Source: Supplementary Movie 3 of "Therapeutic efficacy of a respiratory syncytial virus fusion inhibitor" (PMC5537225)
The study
The authors study how the compound JNJ-53718678 binds the RSV fusion (F) protein and test it in infected cells and animals. They also isolated viruses carrying single F changes, L141W or D489Y, after growing RSV in the compound.

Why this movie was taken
It is the no-compound condition of a live infection assay. Human A549 cells were infected at MOI 1 in the cold, to synchronise entry, then warmed and imaged at 20x. Top left: wild-type virus; bottom left: L141W; bottom right: D489Y. Blue: nuclei (NucBlue Live). Orange: cell bodies (CellTracker Orange). Green: GFP made from the recombinant virus, reporting infection. Top right: plot of percentage infected cells against hours post infection, drawn in full from the start (grey no virus, green wild-type, purple L141W, blue D489Y); a red vertical line apparently marks the current time. Images were taken hourly from 5 h after infection to about 52 h on the plot. No scale bar.

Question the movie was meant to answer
How does infection progress over time in cells given each of the three viruses when no compound is present?

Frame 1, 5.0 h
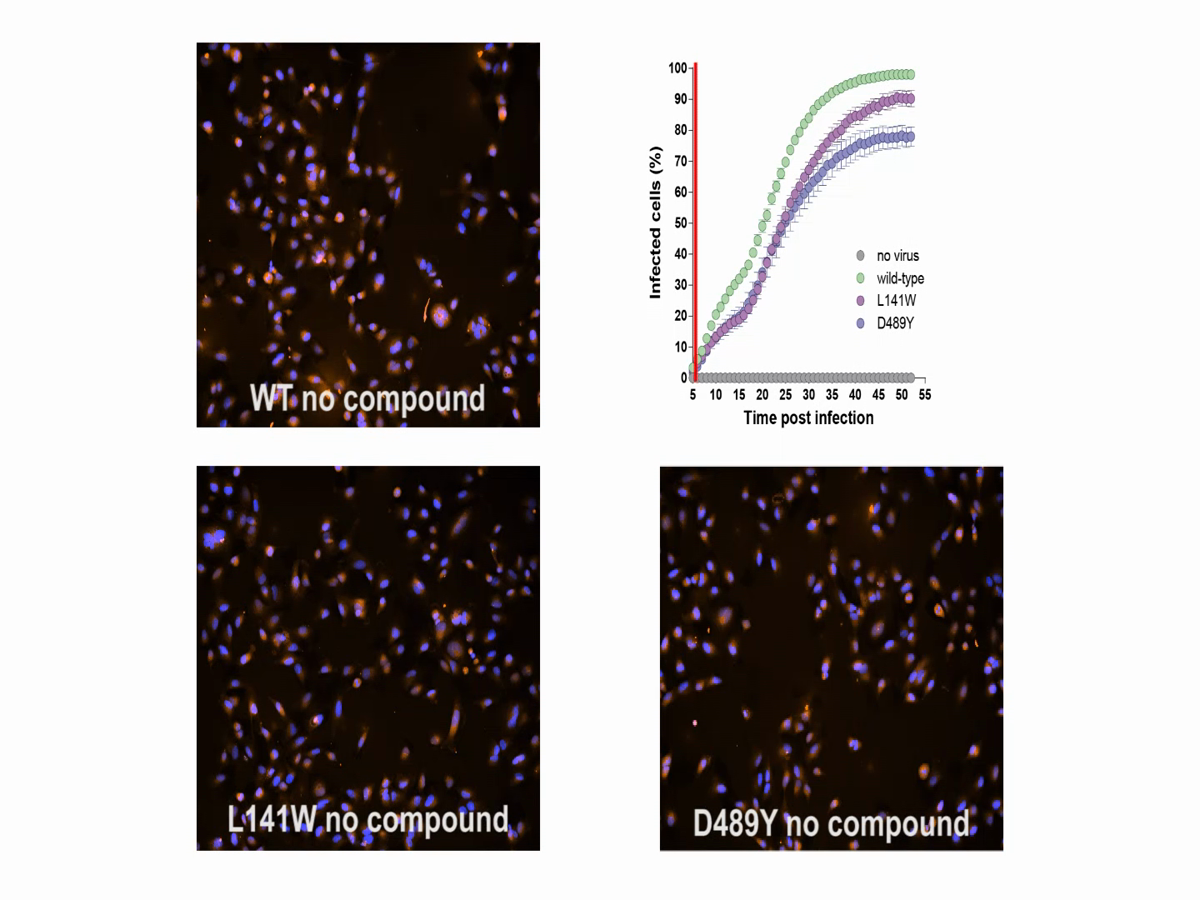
A549 cells, a human lung epithelial line, are the hosts here, and RSV must fuse with them before it can replicate. From other work, the F trimer springs from its prefusion to its postfusion shape, driving its fusion peptide into the host membrane and merging the two membranes. The viral polymerase then transcribes the negative-strand RNA genome in the cytoplasm, so GFP reports viral gene expression, hours after entry itself. F newly made by an infected cell can also reach its surface and fuse it with neighbours into syncytia. L141W lies in the fusion peptide region, which starts the F1 subunit at about residue 137 (PMC4569726). D489Y lies near the central inhibitor pocket and is thought to hinder the rearrangement that lets inhibitors in (PMC8475503). Without compound, the comparison asks what each change costs the virus.

At 5 h the cells are still in the latent phase of reporting: NucBlue nuclei and CellTracker-filled bodies are plain in all three wells, but I see no clear GFP, and the plot starts at only a few percent infected. The cells are spread and sparse, with open gaps that could limit contact-dependent spread. A few tight nuclear clusters already sit in the wild-type and L141W wells; since GFP is absent, these are probably cell clumps or pre-existing multinucleate cells rather than virus-made syncytia.

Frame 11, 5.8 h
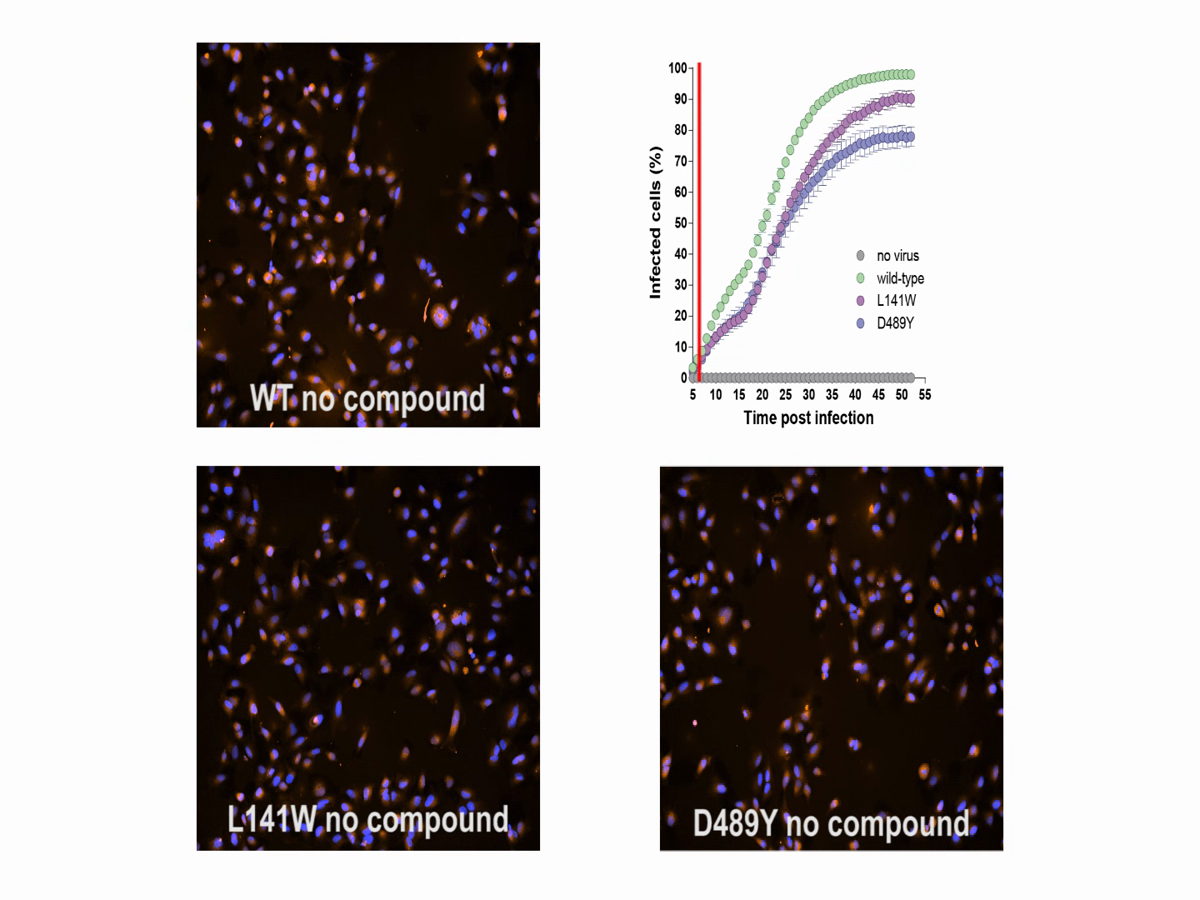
The infected cells have not visibly changed: all three wells still lack clear GFP, and the nuclei and cell bodies keep their positions and shapes. Because images were taken hourly, this stretch may largely repeat one exposure, so the stillness says little about how much the cells move.

The plot's time marker has advanced slightly, into the first rise of the curves, where only about 3 to 6% of cells score as infected and the three viruses are hardly separated. Viral transcription is probably under way in many cells that still look dark, since GFP must be transcribed, translated and folded, then accumulate above the CellTracker and NucBlue signals. The few cells already counted may be too dim to see at this display contrast, or lie outside these fields. No difference in entry among wild-type, L141W and D489Y can be read from the cells yet.

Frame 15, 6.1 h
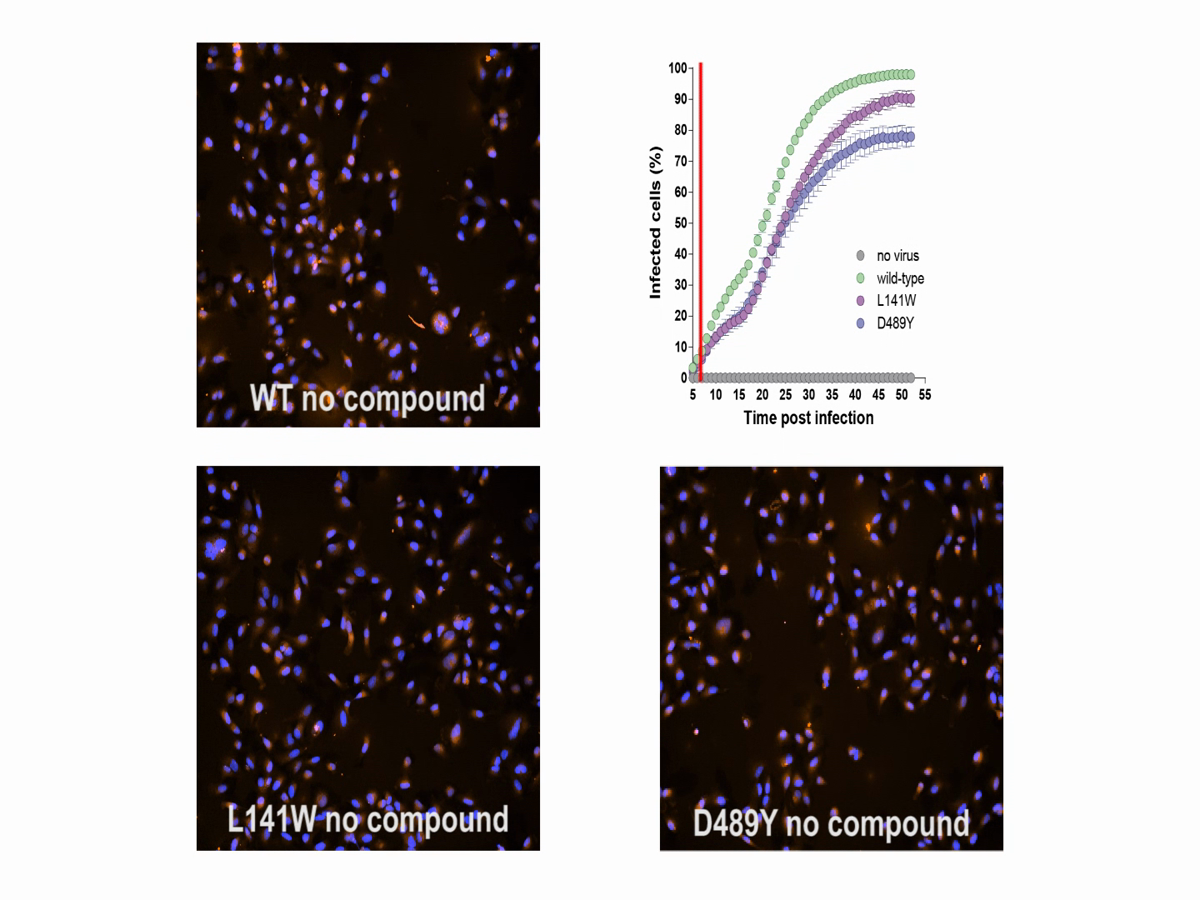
The A549 cells are crawling and reshaping, so they are still motile while any early infection remains hidden from view. This is the first new hourly exposure, so the change from the last image reflects roughly an hour of movement. Much of it is a displacement shared by every cell in all three wells, about one nucleus in length, which is the field shifting rather than migration. What remains after allowing for it is real but more modest: cells move in differing directions, typically by less than half a nucleus, a few by about a whole one, and some elongated bodies change outline. That supports the earlier suspicion that the stillness was a repeated image.

No clear GFP has appeared with any virus, consistent with reporter protein still building up. The tight nuclear clusters in the wild-type and L141W wells persist while their neighbours move, without obvious recruitment of new nuclei, which fits pre-existing clumps or multinucleate cells better than active syncytium growth. Nuclei stand out more in every well, mainly because NucBlue is still being taken up; CellTracker is only slightly weaker with wild-type and L141W and hardly changed with D489Y, so nothing here points to an effect of the virus.

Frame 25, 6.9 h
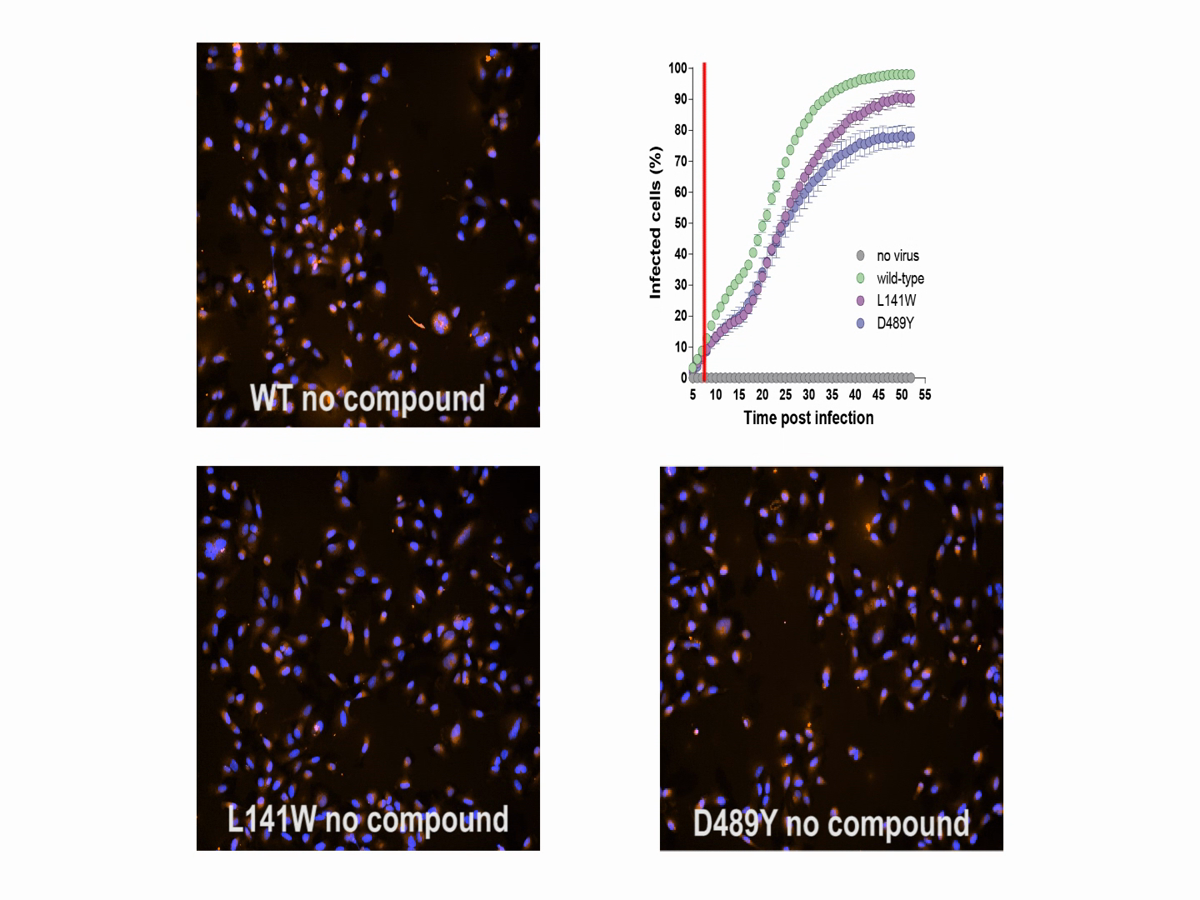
The A549 cells show no visible change over this interval: nuclei, cell bodies and the tight nuclear clusters hold the same places and outlines in all three wells. Since these cells moved clearly between the last two exposures, this is almost certainly the same hourly image held on screen, not cells that have stopped crawling.

I still see no clear GFP with wild-type, L141W or D489Y, although the plot's marker has moved on to where roughly a tenth of cells, or slightly fewer, score as infected. The gap between count and picture fits a threshold set below what this display shows, with the first cells holding only a little reporter. Any positives this early probably come from the inoculum, because RSV generally needs longer to make new infectious particles. Wild-type is only starting to pull ahead on the plot, and the cells themselves do not yet show that lead.

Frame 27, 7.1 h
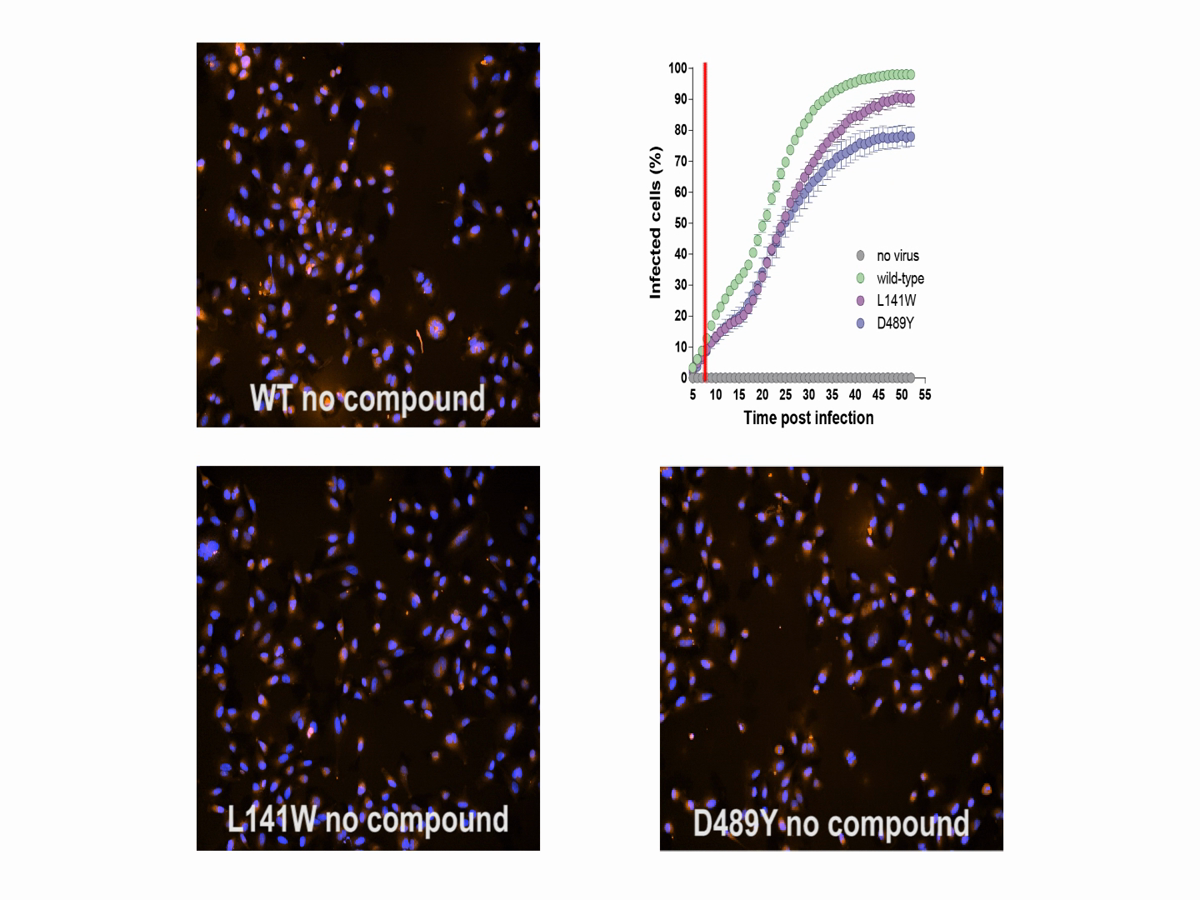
The A549 cells have crawled and changed neighbours again, so this is the third hourly exposure and infection has not visibly slowed them. Some of the displacement is a small drift shared by all cells, but real rearrangement remains: in the wild-type well, a loose group beside the gap has spread apart while cells in the crowded region have drawn closer together. Such crawling changes which cells touch, and so could later influence where newly made F or virus reaches a neighbour.

The rounded multinucleate-looking body in the wild-type well and the tight nuclear cluster in the L141W well stay compact without obviously gaining nuclei, which again argues against active virus-driven fusion. I still see no clear GFP with any virus, although the plot scores roughly a tenth of cells as infected. Reporter is probably still accumulating below what this display shows, so the cells offer no evidence yet that either F change slows infection.

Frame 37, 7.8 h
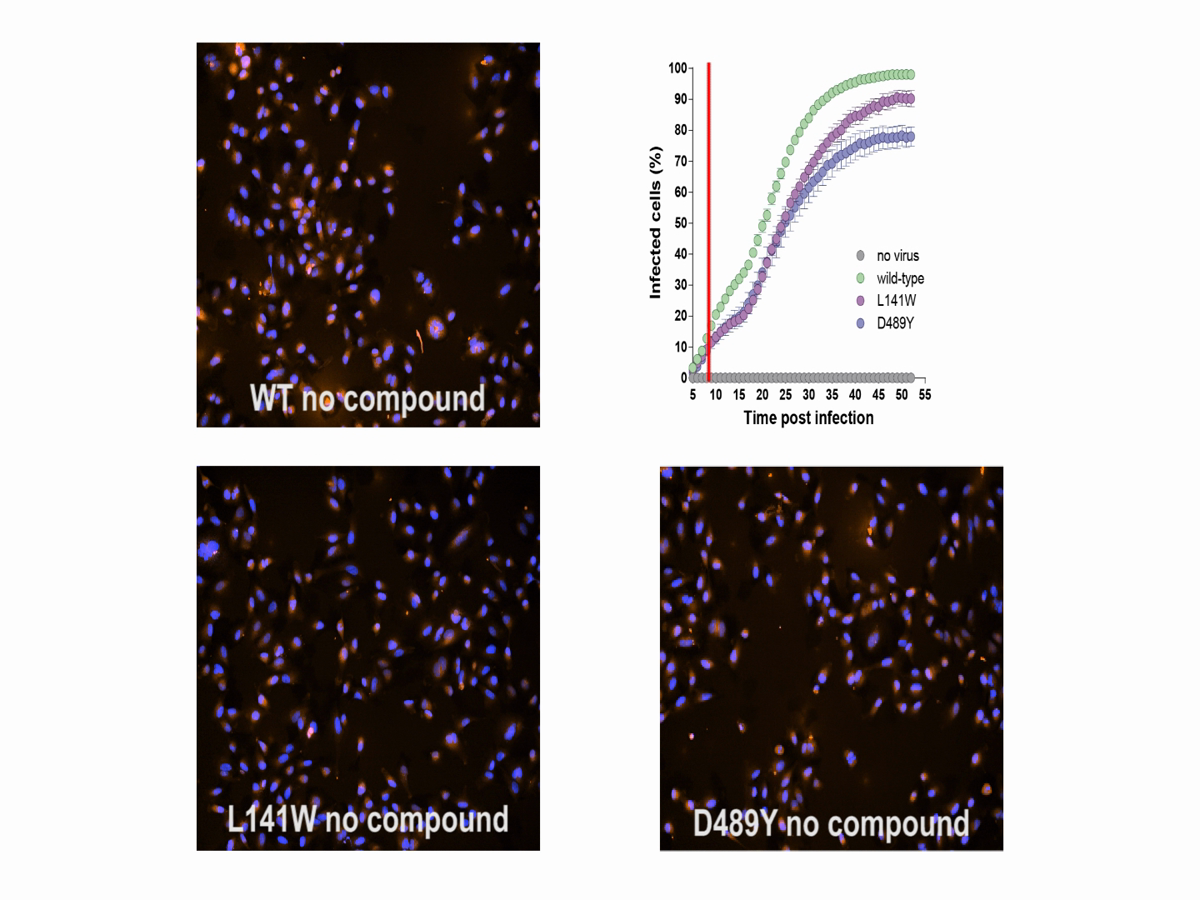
The A549 cells show no visible change here: nuclei, cell bodies and the compact multinucleate-looking groups keep the same places and outlines in all three wells. This is almost certainly the third hourly exposure still on screen, so it gives no new information about crawling, fusion or cell health.

The plot's marker has meanwhile moved to a little past 8 h, where wild-type scores roughly 13 to 15% infected and both mutants nearer 10 to 12%. I still see no clear GFP in any well, so this small lead comes from the plot alone. If it is real, it probably reflects first-round infection, with more wild-type particles completing fusion or their reporter crossing threshold sooner. A slight difference in the dose of infectious virus could produce the same gap. L141W and D489Y stay nearly superimposed, so nothing yet separates the cost of one F change from the other.

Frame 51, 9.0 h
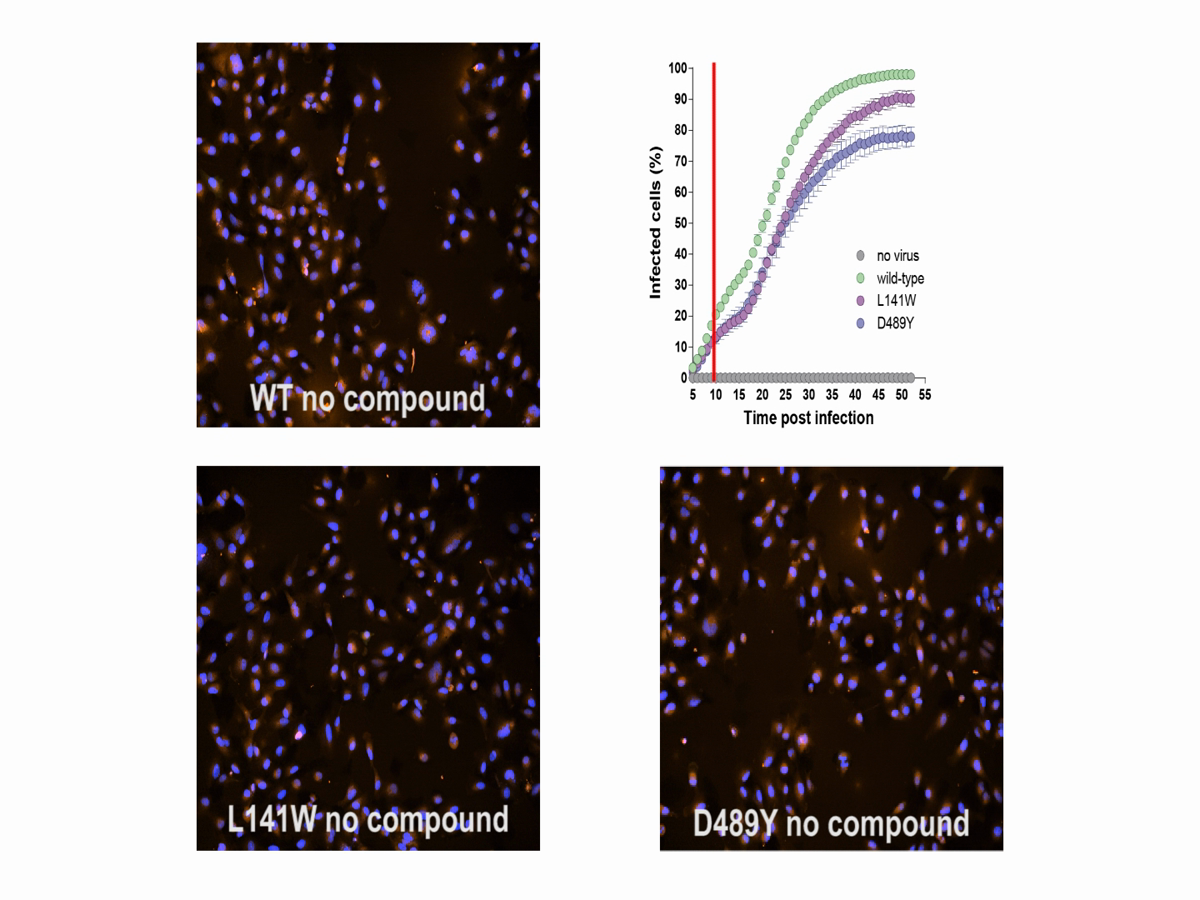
The A549 cells keep crawling through what look like two new hourly exposures, and the crowded nuclei in the wild-type well have loosened and separated again. Their earlier drawing together was therefore passing contact between motile cells; fused cells would not come apart like this. The rounded multinucleate-looking body nearby stays intact without clearly gaining nuclei, while the tight L141W cluster is slipping out of view at the field edge, so it can no longer be followed reliably.

I still see no clear GFP in any well, yet by the plot's marker, now just short of 10 h, wild-type has climbed to roughly 17 to 20% infected and both mutants only to about 12 to 13%. This widening lead is still early for new progeny, so it probably reflects more wild-type particles completing entry, or faster reporter build-up. Unequal infectious dose remains possible. L141W and D489Y still overlap.

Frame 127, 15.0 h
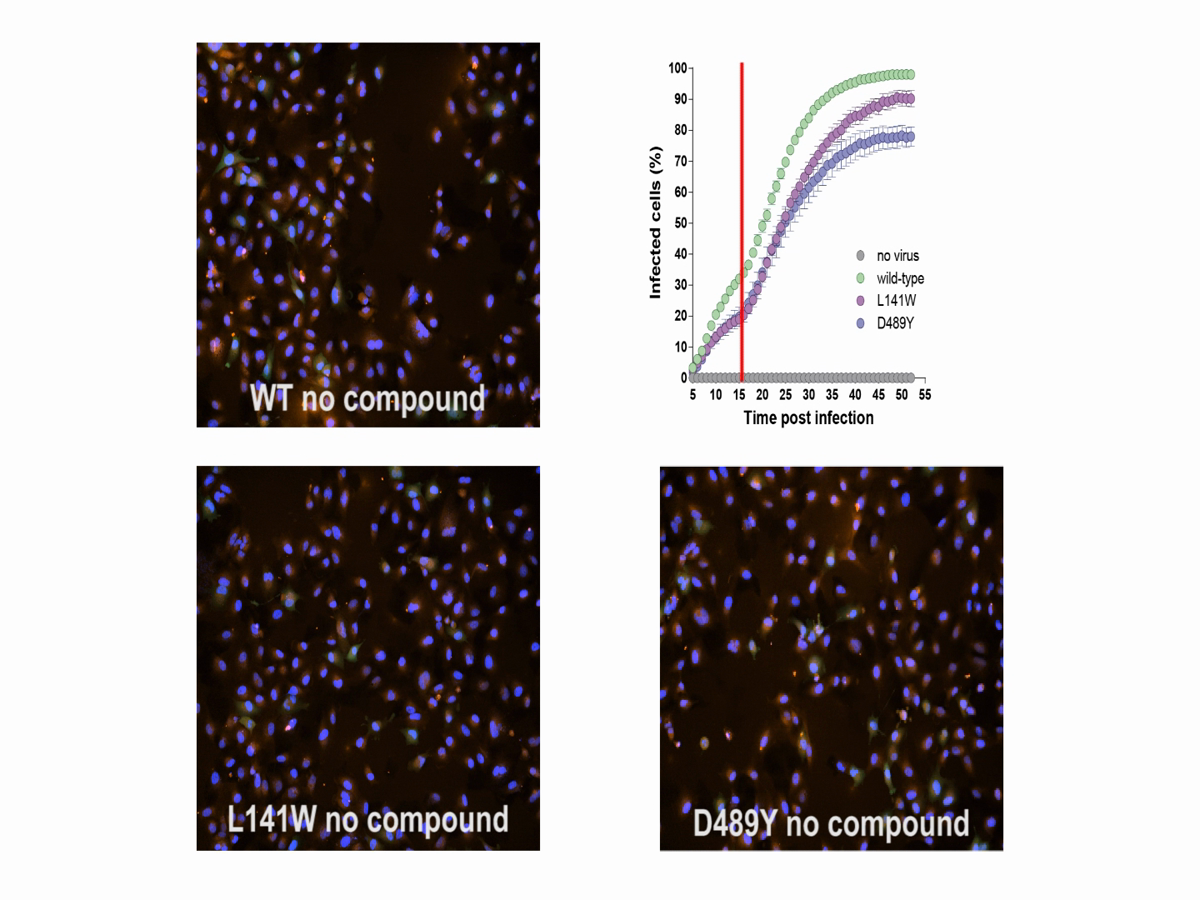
Reporter protein has now built up enough to see: from about 12 to 13 h, after fainter hints, GFP emerges in scattered A549 cells in all three wells and strengthens to 15 h. It fills whole bodies and thin processes, as expected for a soluble protein made by viral transcription in the cytoplasm. The positive cells are mostly separate, spread cells among dark neighbours, with no obvious GFP-filled syncytia, so they look like independent infections by the inoculum.

At the plot's marker, just short of 16 h, wild-type scores roughly 33% and both mutants about 20%. The mutant curves flatten most over this stretch, while wild-type keeps climbing. Probably most inoculum infections have now been detected, and wild-type achieved more of them through better entry or a higher effective dose. L141W and D489Y remain superimposed, and GFP is too dim here to rank the viruses by eye. All three curves steepen just ahead, where progeny-driven spread could begin.

